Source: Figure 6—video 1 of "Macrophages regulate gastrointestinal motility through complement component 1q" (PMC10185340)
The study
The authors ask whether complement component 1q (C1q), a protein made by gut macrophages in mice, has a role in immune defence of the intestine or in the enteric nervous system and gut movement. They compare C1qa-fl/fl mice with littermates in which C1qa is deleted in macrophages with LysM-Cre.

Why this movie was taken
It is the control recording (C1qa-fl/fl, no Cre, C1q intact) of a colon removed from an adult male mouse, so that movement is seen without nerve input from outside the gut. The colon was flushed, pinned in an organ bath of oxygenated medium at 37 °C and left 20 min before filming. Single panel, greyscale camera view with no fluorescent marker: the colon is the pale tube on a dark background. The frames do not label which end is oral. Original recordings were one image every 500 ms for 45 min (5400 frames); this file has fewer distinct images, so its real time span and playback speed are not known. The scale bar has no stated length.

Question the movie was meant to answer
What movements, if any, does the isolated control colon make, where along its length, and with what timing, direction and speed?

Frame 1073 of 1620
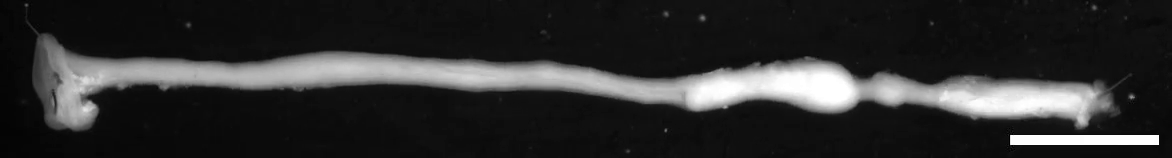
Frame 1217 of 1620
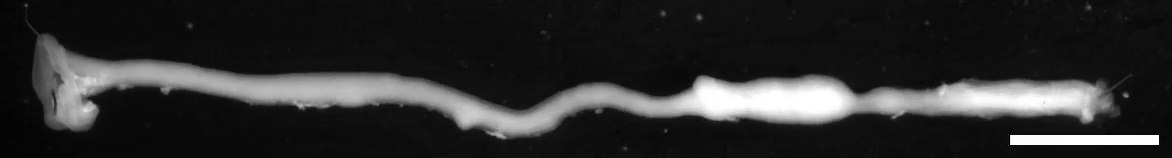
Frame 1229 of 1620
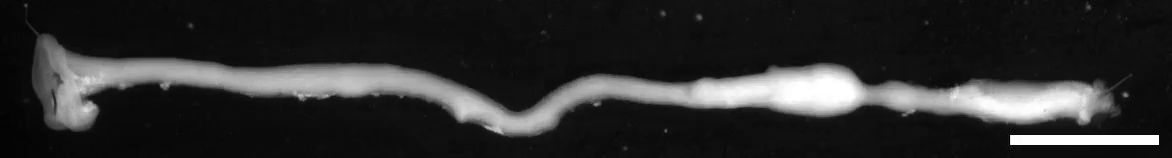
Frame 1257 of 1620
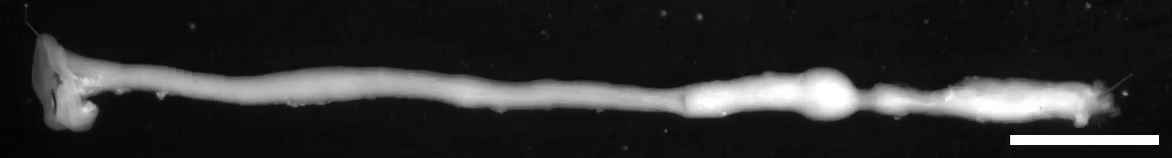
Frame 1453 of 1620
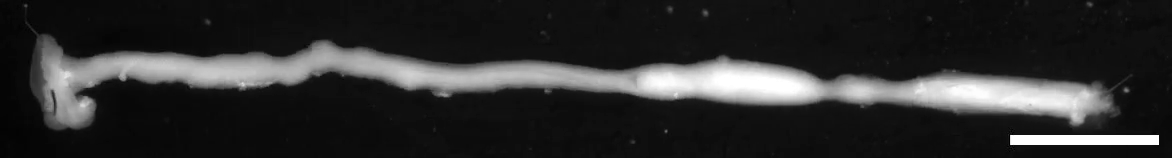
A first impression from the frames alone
A sharp transverse edge appears inside the wall at the bulge's near end and persists through later rests. Seen: in early rests (139, 185, 324, 462) the bulge fades gradually into the slender tube. From 1073, and at 1109, 1155, 1257, 1293, 1339, 1432, 1453, 1524 and 1570, a thin dark line borders a blunt bright edge. The outer wall often tapers smoothly across this line, so it does not simply mark a ring constriction. My notes missed it. Inference: it is probably the trailing face of retained contents, perhaps compacted material or a mucus-bound plug, seen through thin wall. A fixed mucosal fold is the main alternative. If it is the contents' edge, wall movement and content movement can be measured separately without a label.

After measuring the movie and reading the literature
Sharp line in colon stays with the wall
In one isolated mouse colon, a sharp line where the slender part meets its bulge stayed close to the same spot on the gut wall over four contraction cycles, even when the brightest contents moved away, so it marks something fixed to the wall (a fold, a tone or thickness step, or stuck material) rather than the free back end of moving contents.

Limits first: this is one colon with one usable wall landmark. A second landmark could not be tracked reliably, the tissue was not opened, and there is no second control movie.

The control colon has a slender half and a bright mid-section bulge; flushing evidently left bright material in it (inference). The first reader saw a thin dark line with a blunt bright edge appear at the bulge's near end and took it for the back face of those contents.

The line is real. Brightness rises there about twice as steeply in rests after frame 1030 as before, and the dark line is about 14 grey levels deep in later rests. It appears at about 1030-1036, just after a strong contraction, and weakens during contractions.

The interpretation fails the reader's own test. A bright speck on the lower border, probably fat, serves as wall landmark. With edge and speck located independently, 144 of 165 frames after 1040 put the edge 33-41 pixels from the speck, and 123 of 125 when the edge is clear, while the gut slides by some 65 pixels. When the edge is weak only 21 of 40 fit.

Contents behave otherwise. Before 1030 the bright front steps rightward relative to the wall at successive complexes. In both large withdrawals, 1372-1395 and 1476-1504, the rear of the brightest material moves more than 60 pixels past the speck, yet a step remains near the edge position, well above the neighbouring zone. In the second it sits at 28-34 pixels rather than 37. The sharp edge is at 35-36 pixels in both following rests. In the last rest the brightest material has not returned, so that edge is largely the dark line itself.

Nor is the position wholly new at 1030: at 880-985 an inner step already sits 37-38 pixels from the speck, inside the bulge. Earlier evidence is ambiguous. Clipping of 20-62% of bulge-centre pixels would help hide it.

The best reading, about 75%, is a boundary fixed to the wall: a fold, a tone or thickness step, or the rim of stuck material. Stuck material is still contents, so the 'plug' idea survives in that form; a freely moving trailing face is about 12%.

The mutant movie shows no matching line, but it looks different. The paper analyses only complex number, period and velocity; Fig 6G includes the bright band but no line. Nearest known is stepwise pellet movement by colonic complexes (PMC7040375). What is left is modest: in this movie the line should not be used to separate content movement from wall movement.

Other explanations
1. Free trailing face of retained contents. For: before 1030 the bright front did step rightward relative to the wall (about -72, -65, -56, -54, then -37 px), and the end is blunt. Against: 123 of 125 clear-edge frames fixed to the wall; a step remains in 2 of 2 withdrawals. About 12%. A stuck plug is also contents, and is counted in the best reading: the first reader's 'mucus-bound plug' is not excluded, only an edge that moves independently of the wall.
2. Mobile contents that always stop at the same wall site. For: same edge place after 2 of 2 withdrawals; tube narrower on the near side (22-28 px at -60 to -45 against 33-41 px at -30 to -15 after 1050). Against: the residual step, and no full return of bright contents in the last rest. About 8%.
3. Passing ring contraction alone. Against: line deepest at rest, weak in contractions. About 3%. A lasting local tone step is included in the best reading.
4. Clipping, compression or focus. Clipping explains part of the apparent novelty at 1030, not a line that moves with tissue in unsaturated frames. About 2%.

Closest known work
PMC7040375 (opened, passages) is nearest: isolated flushed mouse colon with an inserted pellet, moved in steps by CMCs and reflex contractions, stopping when the ring contraction subsides, sometimes briefly retrograde, rarely expelled by one CMC. Same: stepwise content movement. Left over: a line fixed to the wall within an unlabelled, supposedly empty colon.
PMC11390470 (opened, passages): isolated mouse colon CMCs; 4 of 20 preparations expelled no pellets before flushing. Rod-mounted; no line in passages read.
PMC8355373 (opened, passages): video and electrical recording during fluid propulsion in mouse colon; no wall-fixed line in passages read.
PMC4021129 (not opened, search opening only): CMMCs in empty mouse colon.
Ten searches made in this session were limited to titles and abstracts; none of the seven on this topic returned a transverse line or wall-fixed content boundary.

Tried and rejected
Template tracking of the speck drifted onto other tissue. The border-path tracker fails at about 250-400 and 535-660, not used. Second landmark (upper bump) inconclusive. Squared-width volume showed no trend (about 299,000-340,000). The lower-band step at 400-470 did not exceed its comparison zone (3.4 against 5.1) and at 1-185 lay at -29 to -32 px, so presence from the start is not claimed. A weak upper-band signal gave no consistent edge position.

